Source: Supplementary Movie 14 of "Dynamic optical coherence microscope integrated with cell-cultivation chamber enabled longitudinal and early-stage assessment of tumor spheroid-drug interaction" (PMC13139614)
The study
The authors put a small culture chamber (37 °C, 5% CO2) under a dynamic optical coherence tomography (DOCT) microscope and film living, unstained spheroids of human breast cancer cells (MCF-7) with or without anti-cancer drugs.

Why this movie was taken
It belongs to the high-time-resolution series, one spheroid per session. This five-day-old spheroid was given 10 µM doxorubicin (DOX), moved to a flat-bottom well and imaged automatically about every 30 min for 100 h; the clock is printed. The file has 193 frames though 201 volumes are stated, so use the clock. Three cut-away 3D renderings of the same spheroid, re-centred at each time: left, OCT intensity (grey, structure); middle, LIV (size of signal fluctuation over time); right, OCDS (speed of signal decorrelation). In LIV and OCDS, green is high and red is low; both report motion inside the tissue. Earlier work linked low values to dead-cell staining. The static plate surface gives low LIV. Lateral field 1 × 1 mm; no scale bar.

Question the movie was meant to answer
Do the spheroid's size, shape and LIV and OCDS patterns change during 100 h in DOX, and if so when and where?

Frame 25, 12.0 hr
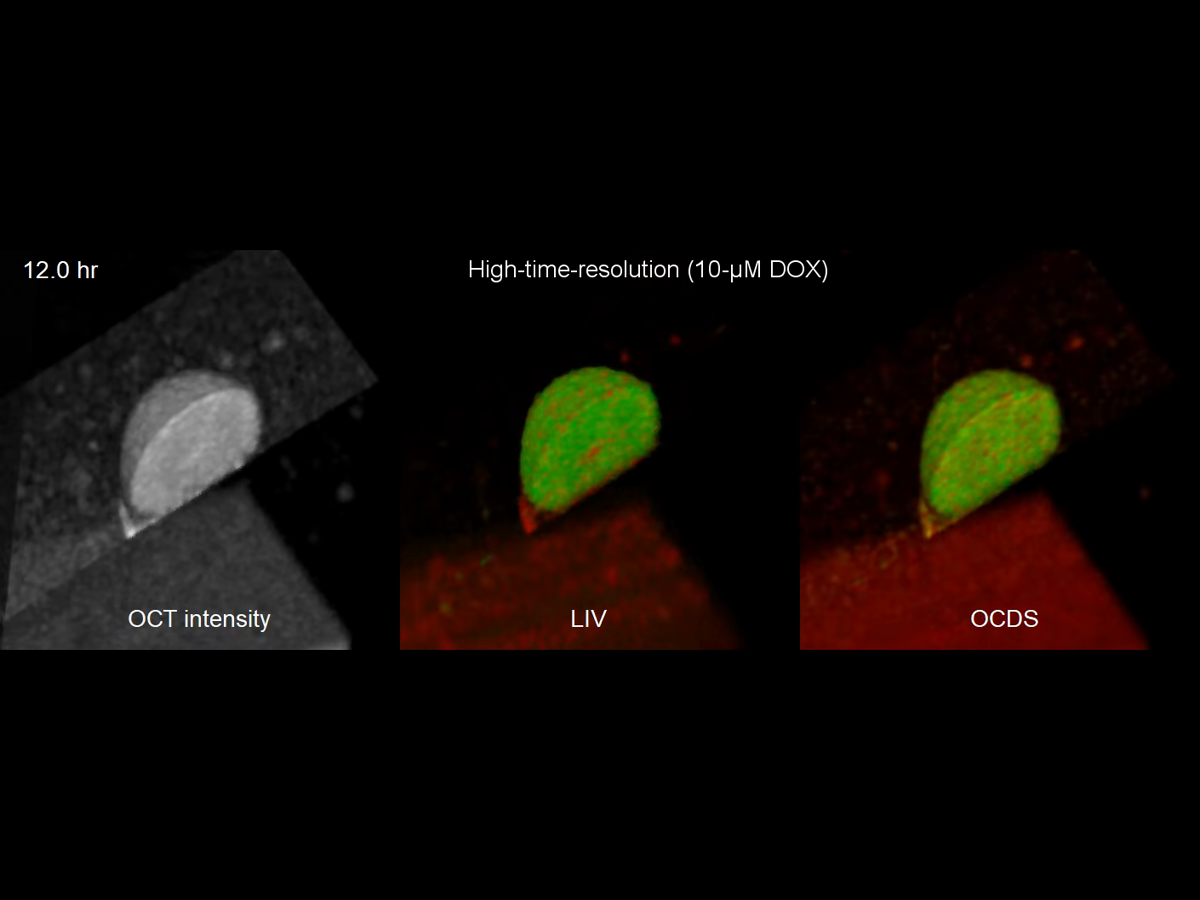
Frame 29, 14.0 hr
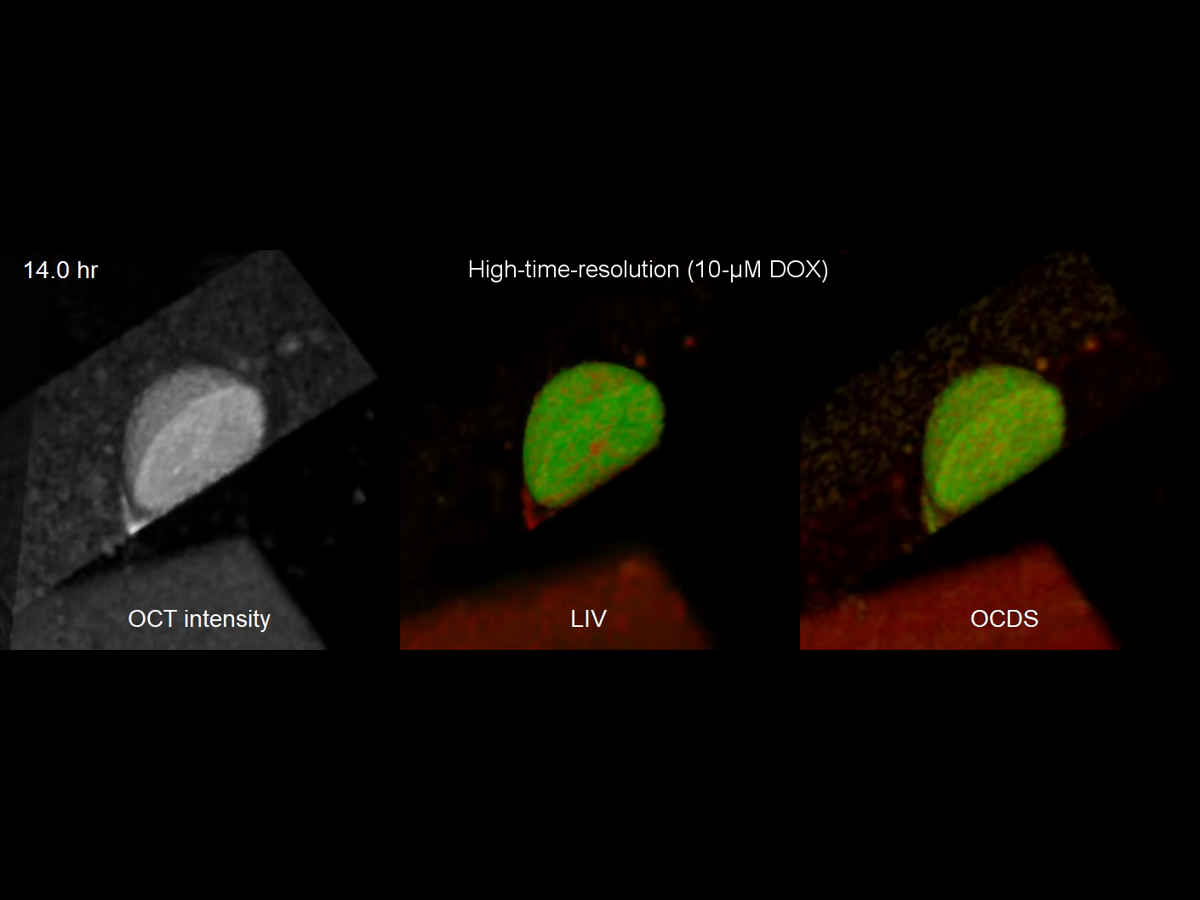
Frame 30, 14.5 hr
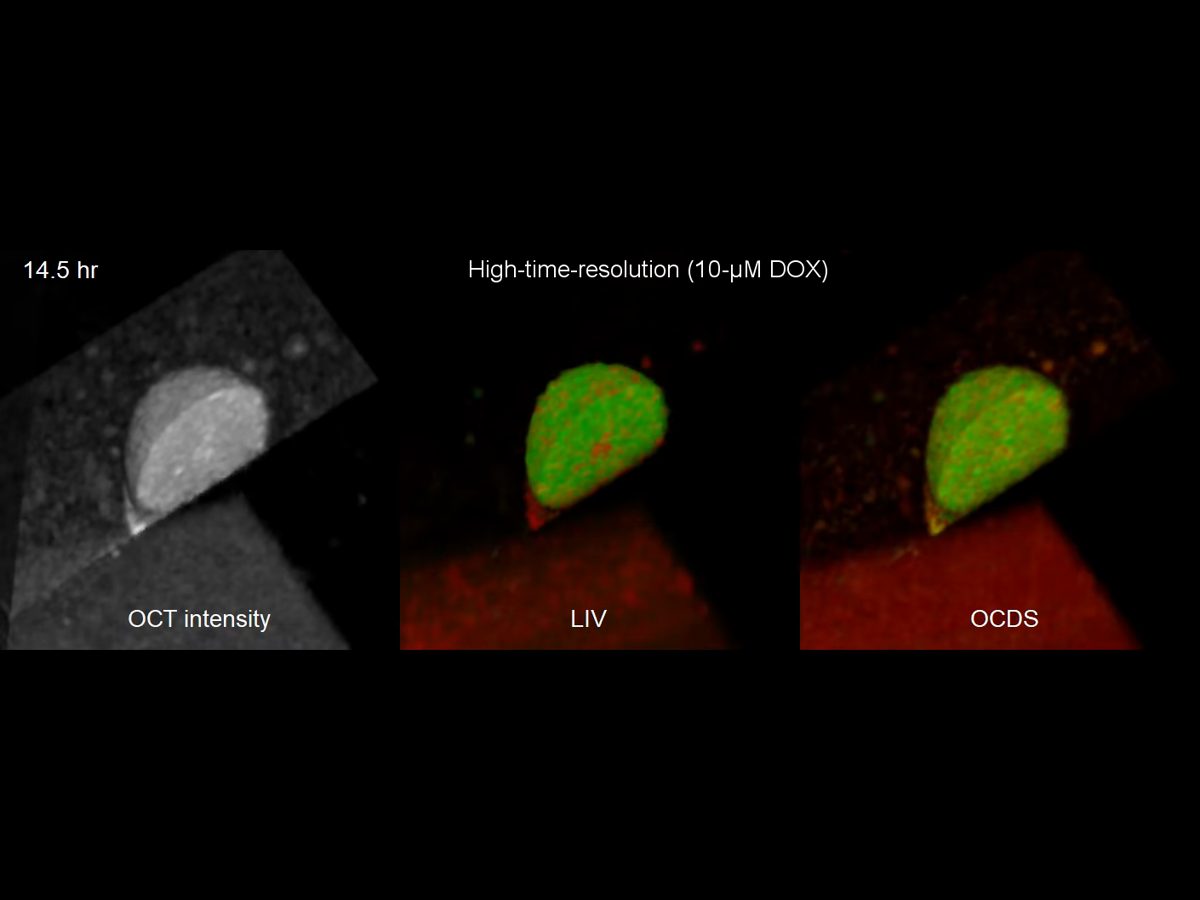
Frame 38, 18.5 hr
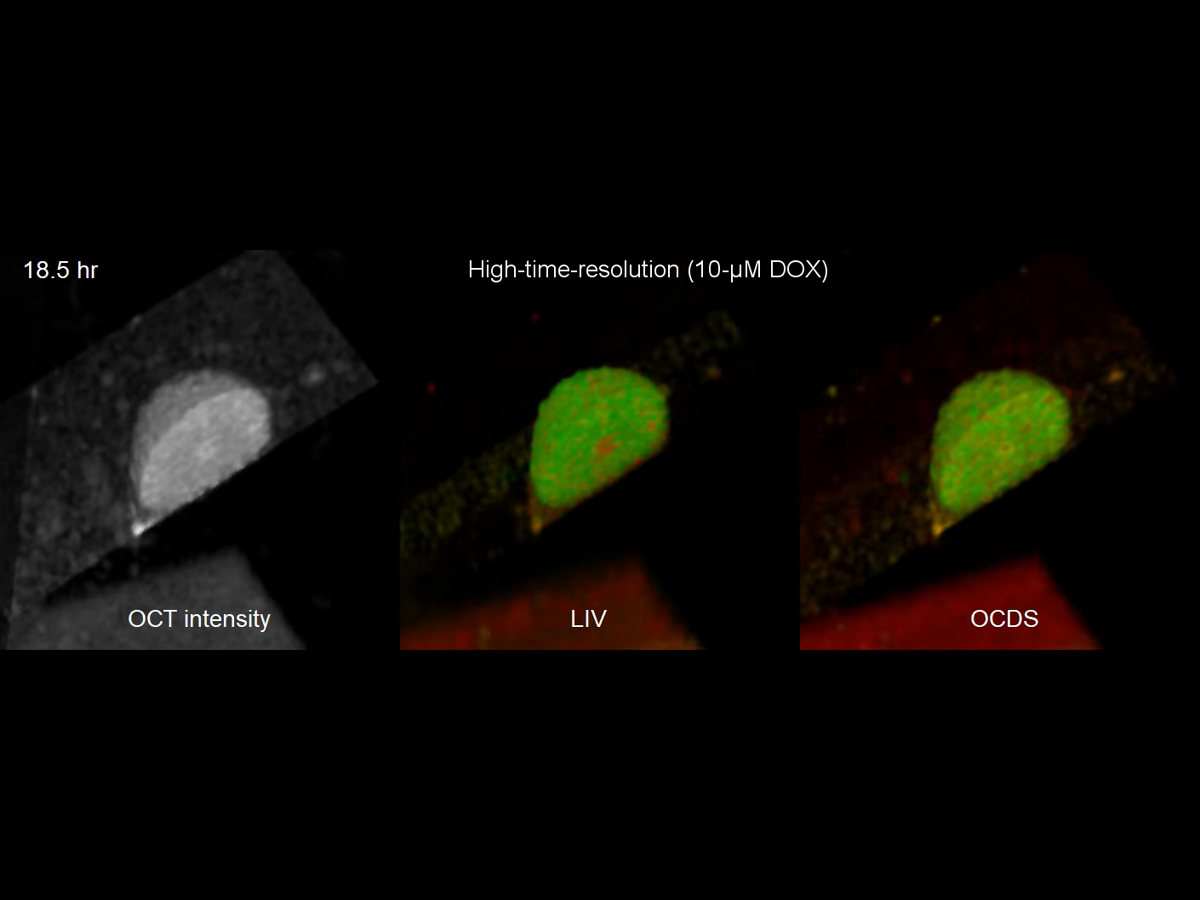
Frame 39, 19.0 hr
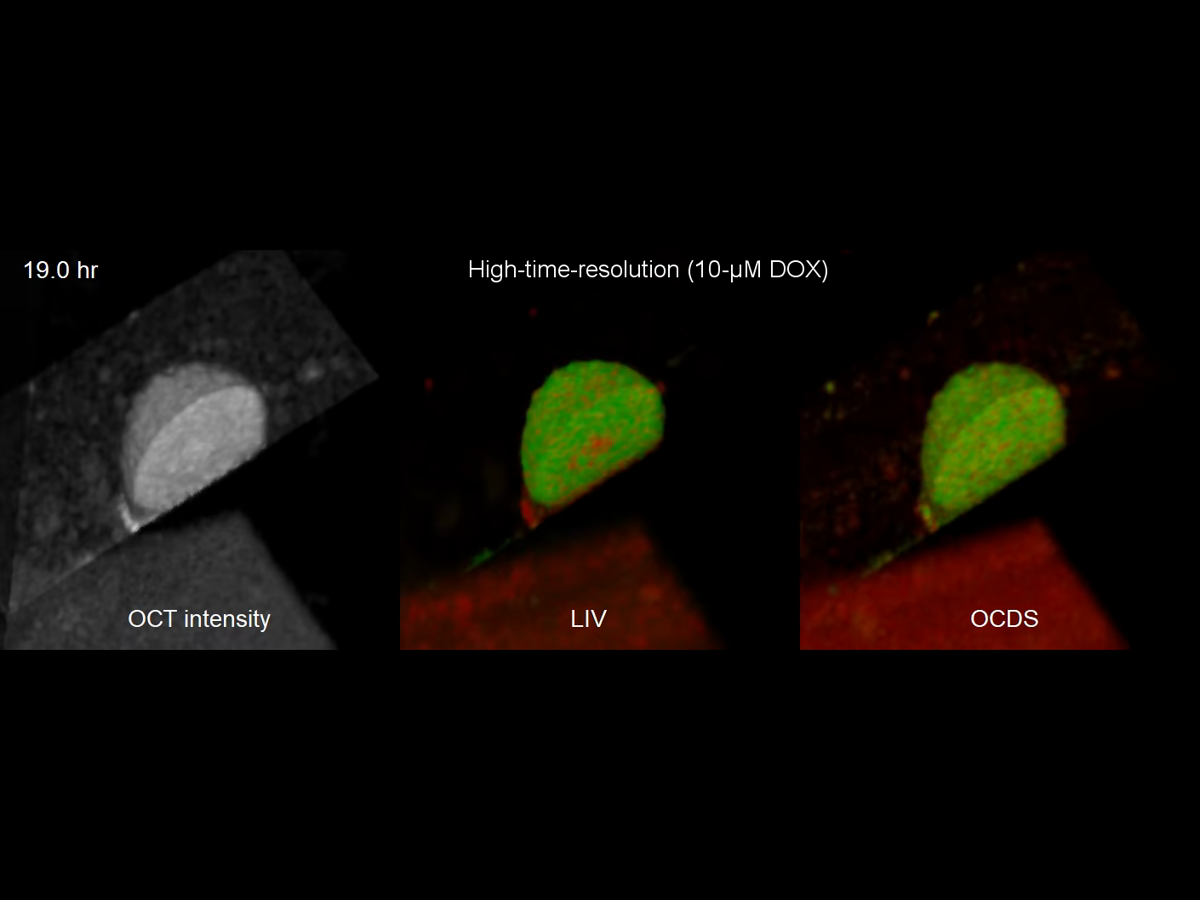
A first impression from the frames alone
Fluctuation strength falls about a day before fluctuation speed. Frames: LIV slips across core and margin from the first day and low-LIV flecks pepper much of the cut face by 38 h, while OCDS stays high until about 40 h. Inside, LIV then stays nearly level from 40 to 50 h as OCDS drops. The two signals therefore fail in sequence rather than together. Established: LIV reports how large the signal fluctuation is, OCDS how quickly the signal decorrelates. Inference: fewer organelles may move at first, each at near-normal speed, and the remaining transport slows later. LIV could then be an earlier drug readout than OCDS.

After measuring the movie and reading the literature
Motion signal weakens before its speed reading drops
In one breast-cancer spheroid given doxorubicin, the strength of the internal motion signal faded from the first day while the speed-linked reading held for about 40 hours and then fell; the paper's own graphs plot both curves, and nothing here shows whether the late fall means that motion slowed.

First, what could not be tested: no raw volumes, organelle labels or inhibitors are available, so every statement about cause is inference.

In this one doxorubicin-treated MCF-7 spheroid the two motion signals do not fail together. At the centre of the cut face LIV, the size of the fluctuation, is 10% below its start by 13 h; OCDS rises slightly and is 10% down only at 41 h, then collapses. The lag is 28 h at the 10% level, 15 h at 20%, and reverses at 30%. A separate mask agrees. OCT brightness hardly changes during the early LIV fall, so gross signal loss is not the cause. En face slices in Fig. S4 show low-LIV flecks by 31.5-40 h while OCDS is still green.

Repetition is limited. The second 10 uM doxorubicin movie shows the lag at the margin (44 versus 64 h) but not in the centre, where both fall together to 56 h. So margin 2 of 2, centre 1 of 2. At 1 uM OCDS never falls. The untreated core also has LIV first; tamoxifen and paclitaxel centres have OCDS first, though Fig. 8's whole-spheroid curves do not show that reversal. LIV is therefore not shown to be the earlier drug gauge.

The source paper already plots the sequence: Fig. 8 and S11 show mean LIV falling from the start and mean OCDS flat until an arrow near 40 h, mean of three spheroids; Fig. 6 shows a named OCDS bend at 56 h. The passages read do not comment on the lag. The group's earlier 10 uM data, replotted in S11, do not show it: LIV there stays about flat as OCDS falls.

For mechanism, fewer movers at a similar pace is plausible for the first phase: LIV follows the moving fraction, and a toy model gives falling LIV at steady OCDS when only that fraction drops. Progressive slowing across the hump of the OCDS response is not excluded.

That the remaining motion then slows is not secure. Two cores with low OCDS in Fig. 5 have high swiftness in Fig. S9. In 3 of 4 movies with a collapsing core, LIV does not clearly fall during the OCDS collapse; the untreated core is the exception. Faster, freer motion is an untested alternative that swiftness maps of these volumes could decide.

In sum: a real sequence in this movie, plotted in the source paper, partly repeated, with a half-supported mechanism. Its residue is a caution that a late OCDS fall cannot by itself be read as slowing.

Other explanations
1. One process: motion slows progressively, passing over the hump of the OCDS response. For: OCDS is hump-shaped with time scale in the toy model and rises about 9% before falling; slow solutions fit at 18 dB. Against: pure slowing does not readily give level core LIV during the steepest OCDS fall; at 25 dB slow solutions fit poorly (chi-square 6-52 versus 0-3.4). About 25%.

2. Ordinary ageing or chamber drift. For: control mean LIV drifts from about 12 to 9 dB2 (Fig. 8, by eye), and the control core LIV leads. Against: DOX mean LIV falls to about 4. About 12% as main cause, likely a contributor.

3. Signal-to-noise, scattering or multiple-scattering change. For: brightness falls after about 45 h as the spheroid swells; raw signal not available. Against: brightness flat during the early LIV fall. About 14%; more likely after 50 h.

4. Display scaling. Against: starting hues unsaturated (at most 2% of pixels above 115) and Fig. 8 has the same shapes in absolute units. About 4%.

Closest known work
PMC13139614 (source, opened): plots both courses and marks the OCDS bend; does not, in passages read, discuss the lag. Left as new: only the explicit comparison of onsets and the caution about direction.

PMC10858208 (opened, passages; nearest other paper): MCF-7 with 10 uM DOX at days 1, 3, 6; swelling, granular LIV, concentric low OCDS on days 3 and 6; reads LIV as magnitude and OCDS as speed, so different patterns are expected. Three time points, different spheroids. Its LIV and OCDS replotted in S11 do not show LIV falling first.

PMC8606131 (opened, passages): introduces volumetric LIV and OCDS in MCF-7; OCDS is selectively sensitive to slow motion; tens-of-ms dynamics are not measurable.

PMC10505213 (not opened): same methods with PTX and SN-38, by abstract.

Morishita 2026 (supplement reference 1; aLIV and swiftness): not found in search, known only through the supplement.

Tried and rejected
A mask script failed and its rerun gave only the montage; replaced by checks. Brightness loss and display saturation tested and rejected for the early LIV fall. 'LIV always falls first' tested and rejected. My first claim that the second 10 uM DOX movie repeats the full sequence was wrong: the thresholds show it only at the margin. 'Core LIV rises as OCDS collapses' narrowed to 'does not fall clearly', because the rise vanishes over 39-51 h. Toy-model inversion is not unique at 18 dB and ignores the authors' smoothing; used only for which directions are possible. Fixed patches do not follow growth, which confounds the control margin, and the small low core at the start lowers early centre values.

